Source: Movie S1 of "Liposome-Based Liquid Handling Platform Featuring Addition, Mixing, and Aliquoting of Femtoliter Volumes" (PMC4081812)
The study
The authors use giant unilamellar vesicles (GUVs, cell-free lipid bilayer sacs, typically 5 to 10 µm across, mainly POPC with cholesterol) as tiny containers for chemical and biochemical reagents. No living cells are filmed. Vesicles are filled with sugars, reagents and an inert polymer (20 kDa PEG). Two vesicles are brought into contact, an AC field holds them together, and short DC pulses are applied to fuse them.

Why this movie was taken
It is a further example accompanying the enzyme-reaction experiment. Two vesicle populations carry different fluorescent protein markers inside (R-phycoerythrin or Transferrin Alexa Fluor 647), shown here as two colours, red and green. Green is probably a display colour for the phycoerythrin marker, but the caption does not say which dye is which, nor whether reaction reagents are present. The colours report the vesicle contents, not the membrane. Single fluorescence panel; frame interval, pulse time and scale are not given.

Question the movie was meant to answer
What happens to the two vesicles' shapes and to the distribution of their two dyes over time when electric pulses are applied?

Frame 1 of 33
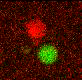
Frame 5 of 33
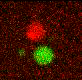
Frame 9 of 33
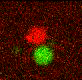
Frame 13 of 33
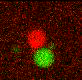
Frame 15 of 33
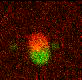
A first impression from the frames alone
A transferrin-rich compartment stays unmixed through fusion and budding. Frames: the patch is present before fusion, juts out as a side lobe with a dim seam (6-9) and stays compact to 31 while the surrounding markers mix. It looks mixed at 15-19 but purer in transferrin at 20-22 and again at 30, where it lies nearer the edge. Had phycoerythrin entered it, the purity should not return. Inference: a sealed small vesicle stuck to the host, resistant to poration because induced membrane voltage scales with radius. A protein aggregate is possible.

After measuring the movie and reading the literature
A red blob survives vesicle fusion unmixed
In the one filmed fusion of two dye-filled artificial vesicles, a small bright red body already on or in the red vesicle stayed separate while everything around it mixed; it may be a small unfused vesicle or a clump of protein, and the movie cannot tell which.

Two vesicles filled with different coloured proteins fuse in this movie, and most of their contents blend quickly. One thing does not: a compact red body. What that body is made of cannot be tested here, because no membrane dye, z-section, bleaching or pulse series exists, and this is one event.

The body itself is real. Before fusion it holds one bearing on the red vesicle in 14 of 14 frames, and its place is brighter than the mirror point in 13 of 13 frame pairs; the same test on the green vesicle finds nothing, 6 of 13. In frames 6-9 it slides to the rim and the outline bulges about 3 pixels at its bearing. After fusion it is the red maximum in 16 of 16 frames, 5-9 standard deviations above the host, and it ends in the larger budded compartment.

The movie supplies its own clock. With the spot left out, the red-to-green ratio of three bands converges from 13.7/0.17/0.05 at frame 14 to 1.00/0.90/0.95 at frame 17. The spot outlasts this by 14 frames with no measured decline, although clipping at its core could hide slow leakage.

The first reader argued that returning purity shows green never entered. Overlap explains it without that step: green at the spot follows host green, averaging 1.01 +/- 0.04 of matched positions. The simple additive model fits imperfectly at frames 16-18 and 21-22.

A small sealed vesicle remains the likeliest identity, about 55%, but less firmly than the first reader held. After fusion the spot overhangs the outline in 0 of 16 frames, and green is about 20% low in frames 21, 22 and 25; these count against an outside satellite. A protein or lipid clump is at about 35%. The size-dependent voltage mechanism is published for cells; my estimate for this body, 0.6-1.4 V, straddles the roughly 1 V threshold, so it stays undecided. Two faint green satellites also stay unmixed, but contact with the host is unproven.

The paper reports only mixing and budding for this movie. All its figures and Fig. S1 were opened: Fig. 4b shows a red patch and Fig. 2 a dark enclosed body, neither discussed. The other movies lack fluorescence. Such contaminants are known in vesicle preparations. What remains new is one clearly timed example, which qualifies complete mixing in this event only.

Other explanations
1) Transferrin-dye aggregate, or dye on lipid/oil debris (35%). FOR: compact, bright, non-leaking, displaces little green; never overhangs after fusion (0/16); lumen contaminants and oil inclusions are known in emulsion-made GUVs. AGAINST: the 3 px bulge in frames 6-9, which an aggregate stuck at the rim could still make. Not excluded by any test here.
2) Small vesicle inside the lumen (25%, counted in the 55%). FOR: Fig. 2 shows an enclosed body excluding all dyes after fusion; green about 20% low in frames 21, 22, 25; 0/16 overhang. AGAINST: mean green ratio 1.01; frame 6-9 bulge.
3) Slow mixing or a pocket open through a neck (7%). AGAINST: bulk clock of 2-3 frames, no measured decline over 16. Clipping could hide slow loss through a very narrow neck.
4) Imaging artefact: clipping, compression, hot spot, trap-held debris (3%). AGAINST: travels with the vesicle, absent from the green control. Trap-held debris not fully excluded.

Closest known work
Nearest opened: PMC4081812 (source), whose Figs 2 and 4b show the same kind of unmixed body as stills without comment. What is left: the time course, i.e. one body followed from before fusion to budding against a mixing clock.
PMC10179211 (passages): GUV preparations contain multivesicular compartments and aggregates, and emulsion-made ones oil inclusions; none followed through electrofusion in the passages seen.
PMC9495357 (passages): microsecond-pulse voltage scales with diameter, threshold about 1 V; cells.
PMC5967737 (passages): simulation of the same size dependence; cells.
PMC10144487 (passages): review citing this work and Terasawa; nothing on unmixed compartments in the passages seen.
PMC4167692 (word search, no match): emulsion-made GUVs fused with cells.
Terasawa's fusion-budding paper was not found in the open search and remains unread.

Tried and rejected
Rejected: phycoerythrin entering and leaving again as an explanation needed for purity (overlap suffices); slow bulk mixing; noise or display artefact (green control negative). Came out against my reading: 0/16 overhang, 20% green deficits in frames 21, 22, 25, and the additive model overpredicts purity at 16-18 and underpredicts it at 21-22; that model's r=0.82 is partly built in because the terms are shared. Unusable: Gaussian-fit amplitudes and most widths (fit bound reached); pre-fusion green ratio (near background). Positive controls: injected 20% and 40% deficits read 0.87 +/- 0.03 and 0.75 +/- 0.02; natural dark hole at frame 19, green about 30 against 66. Frames are correlated, so SEMs are optimistic.

